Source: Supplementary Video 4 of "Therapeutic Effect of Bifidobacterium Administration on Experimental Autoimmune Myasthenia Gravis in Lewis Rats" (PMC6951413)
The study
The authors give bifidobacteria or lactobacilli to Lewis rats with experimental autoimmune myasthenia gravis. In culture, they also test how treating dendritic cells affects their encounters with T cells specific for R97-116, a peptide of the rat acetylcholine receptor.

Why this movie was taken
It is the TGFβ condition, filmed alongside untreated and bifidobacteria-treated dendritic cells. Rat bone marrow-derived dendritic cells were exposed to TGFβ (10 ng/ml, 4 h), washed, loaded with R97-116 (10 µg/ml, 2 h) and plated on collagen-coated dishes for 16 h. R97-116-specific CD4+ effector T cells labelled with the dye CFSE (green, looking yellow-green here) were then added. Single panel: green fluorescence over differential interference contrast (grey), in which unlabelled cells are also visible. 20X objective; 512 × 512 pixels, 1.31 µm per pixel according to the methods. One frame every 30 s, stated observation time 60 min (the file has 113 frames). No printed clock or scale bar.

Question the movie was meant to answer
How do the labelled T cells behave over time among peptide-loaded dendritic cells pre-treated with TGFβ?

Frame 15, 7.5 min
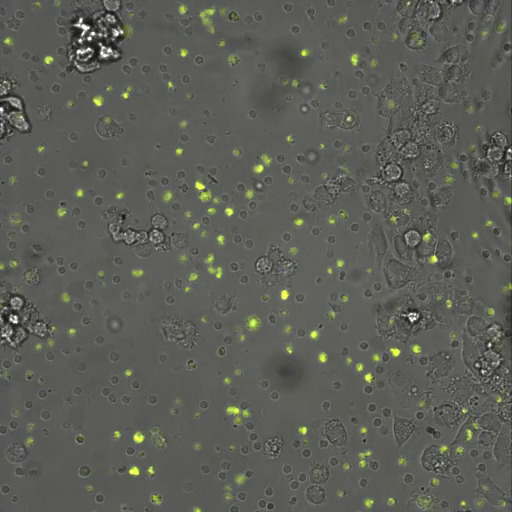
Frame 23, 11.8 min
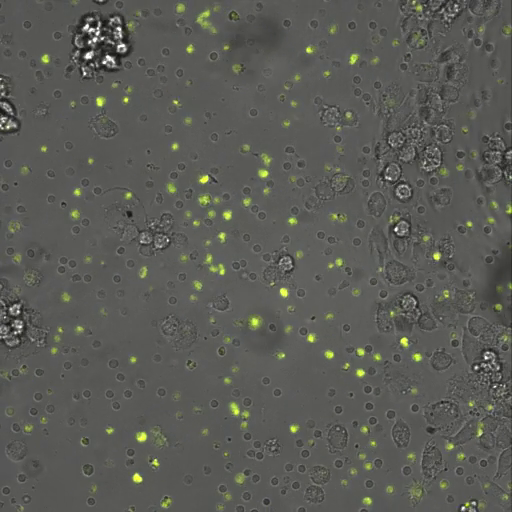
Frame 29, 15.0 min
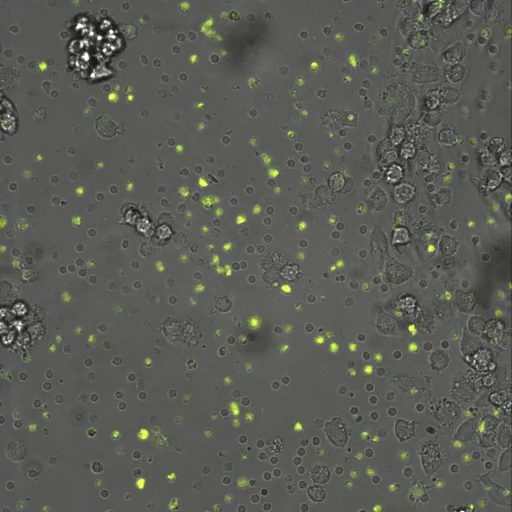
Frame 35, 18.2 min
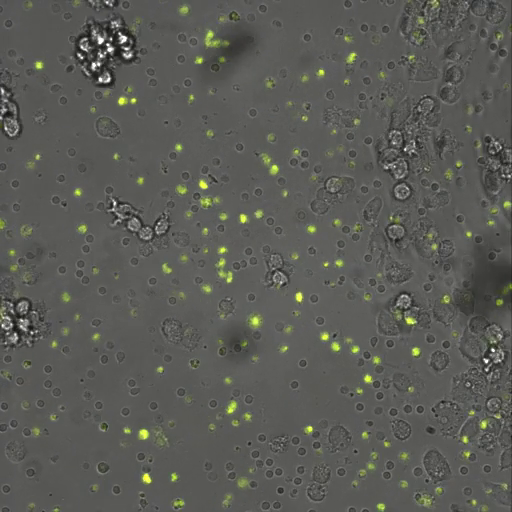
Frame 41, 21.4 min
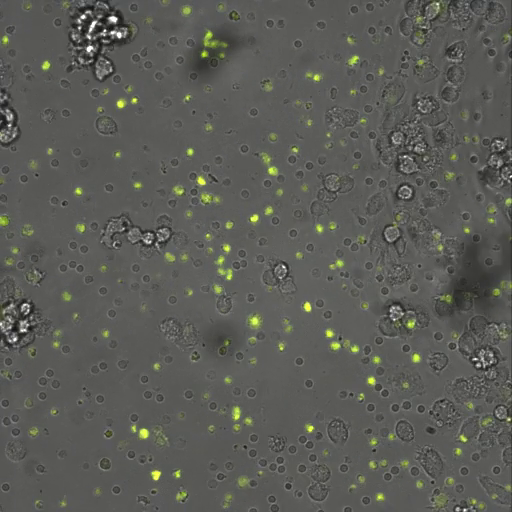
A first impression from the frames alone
CFSE in covered T cells falls by a similar fraction within minutes, too fast for simple digestion. Seen: several T cells over or inside large cells lose roughly 60-70% of their CFSE signal in about 2-3 min, then persist as a dim patch that follows the large cell as it rounds and spreads. Free T cells stay bright. Known: CFSE labels protein covalently and its fluorescein-type fluorescence is quenched by acid. Inference: a fast drop to a plateau, followed by retention, fits phagosome acidification better than proteolysis, so each event may carry a crude pH record. Such rapid acidification would suggest macrophage-like cells, since dendritic cells are generally thought to limit phagosome acidification. A height change or spreading of the T cell could mimic it.

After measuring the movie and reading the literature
T cells over large cells dim within minutes
In one film, 13 dye-labelled T cells lying on or in large cells dimmed; in the 7 that could be timed they lost about two thirds to four fifths of their glow in roughly 3-7 minutes, one was clearly seen being swallowed first, and whether acid caused the dimming was not tested.

The cause was not tested: the film has one dye, one focal plane, no inhibitor and no lineage marker, so acid quenching was checked in 0 of 14 events. What is seen is the dimming itself.

Most labelled T cells stay bright: 98 long non-event tracks end at 0.98 of their starting signal. A scan that did not know the reader's positions found 14 fading tracks, including all three named sites; by eye 13 lie on or in large cells, and event surroundings are more textured than those of 235 other tracks. The clearest is the oval cell. It seizes a T cell with ruffles, encloses it by frames 10-11, and for about two minutes the T cell inside stays bright. Its integrated signal then falls from about 2500 to 870, mostly within two minutes, and a faint patch is still carried at frame 113. The spot does not widen, and signal over most of the carrier falls in parallel. This is the only complete uptake sequence; three others suggest enclosure. Two T cells over one flattened area fade about 9 minutes apart, the second staying bright meanwhile, which argues against a field-wide artefact.

Several measurements limit the first reader's version. Of eight traces fitted, one fit failed; in the other seven the residual is 0.21-0.35, but only two fall within 3 minutes and the rest take 3.8-6.7. Six of seven decline further later, so the plateau is approximate. Spot width changed in three of seven. Two unfitted tracks rebounded, probably by mixing with neighbours. The scan threshold partly forces a similar fraction, and 22 of 235 non-event tracks in similar surroundings did not meet it. The cluster trace dips and recovers.

Engulfment followed by acid quenching fits best, at about 55%. Dye escape from a ruptured T cell is the main rival. 'Macrophage-like' is untested in this GM-CSF/IL-4 marrow culture.

Videos 2 and 3 gave 0 of 2 clear repeats, only two ambiguous dimming cells and tracking errors; image quality differs, so nothing follows about TGFb.

The paper analyses only motility from these recordings, and its supplement adds nothing. Loss of green signal from acidified engulfed cells is already used deliberately in epHero. What remains new is narrow: minute-scale CFSE traces from single T cells in such a co-culture, from one film. That swallowed T cells might be scored as stationary is an inference.

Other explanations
(1) Dye loss from a ruptured or permeable T cell, with escape or dilution below the display floor: ~25%, untested. For: CFSE loss is a known sign of membrane failure; faint speckles in one granular carrier; later decline in 6 of 7. Against: in the oval cell the signal over most of the carrier fell too and a compact patch remained. (2) Proteolysis alone: ~7%. The fall looks too fast in the oval cell (~2 min), but 3.8-6.7 min falls and later decline fit less badly. (3) Height change, defocus, spreading or shading as the general cause: ~10%. Against: oval, and three others with steady width. For: width changed in 3 of 7 (one widened by 0.42 px) and the cluster trace dips and recovers. (4) Bleaching, scaling or tracking swap: ~3% for the fitted events; free tracks 0.98 (n=98), no repeated frames; swaps probably explain the two rebounding tracks.

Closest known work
Nearest opened: PMC11024195 (epHero). Same: green signal in an engulfed cell of T-lineage (Jurkat) or THP1 origin is lost in acidic phagosomes; they prove it with mCherry and bafilomycin/chloroquine. Differs: eGFP not CFSE, apoptotic bait, hour-scale ratios. Left as new here: only minute-scale single-event CFSE traces in a peptide-specific effector T cell/marrow DC culture, cause unproven. PMC3485219 (opened): CFSE-labelled red cells in phagosomes, acidification by LysoTracker; CFSE only marks cargo, no fade trace in the passages read. Not opened (abstract or opening only): PMC9184625 (efferosome acidification needs TRPM7), PMC3442097 (CFSE loss with PKH26 retention re-examined with monocytes), PMC3499560 (DCs that ate apoptotic T cells turn inhibitory).

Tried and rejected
Peak-only dimming (integral falls too); bleaching (free tracks 0.98, n=98); repeated frames (none); display offset (no brightness dependence, n=8, weak). Defocus/spreading rejected for the oval cell, not for every event (width changed in 3 of 7). Granular cell at ~321,474 not fitted: target already dim and fragmented. No clear repeat in Videos 2-3. Not done: lag from closure and whole-carrier sum for events other than the oval cell, hand count of all uptakes, manual check of the 22 non-fading tracks, any TGFb comparison.

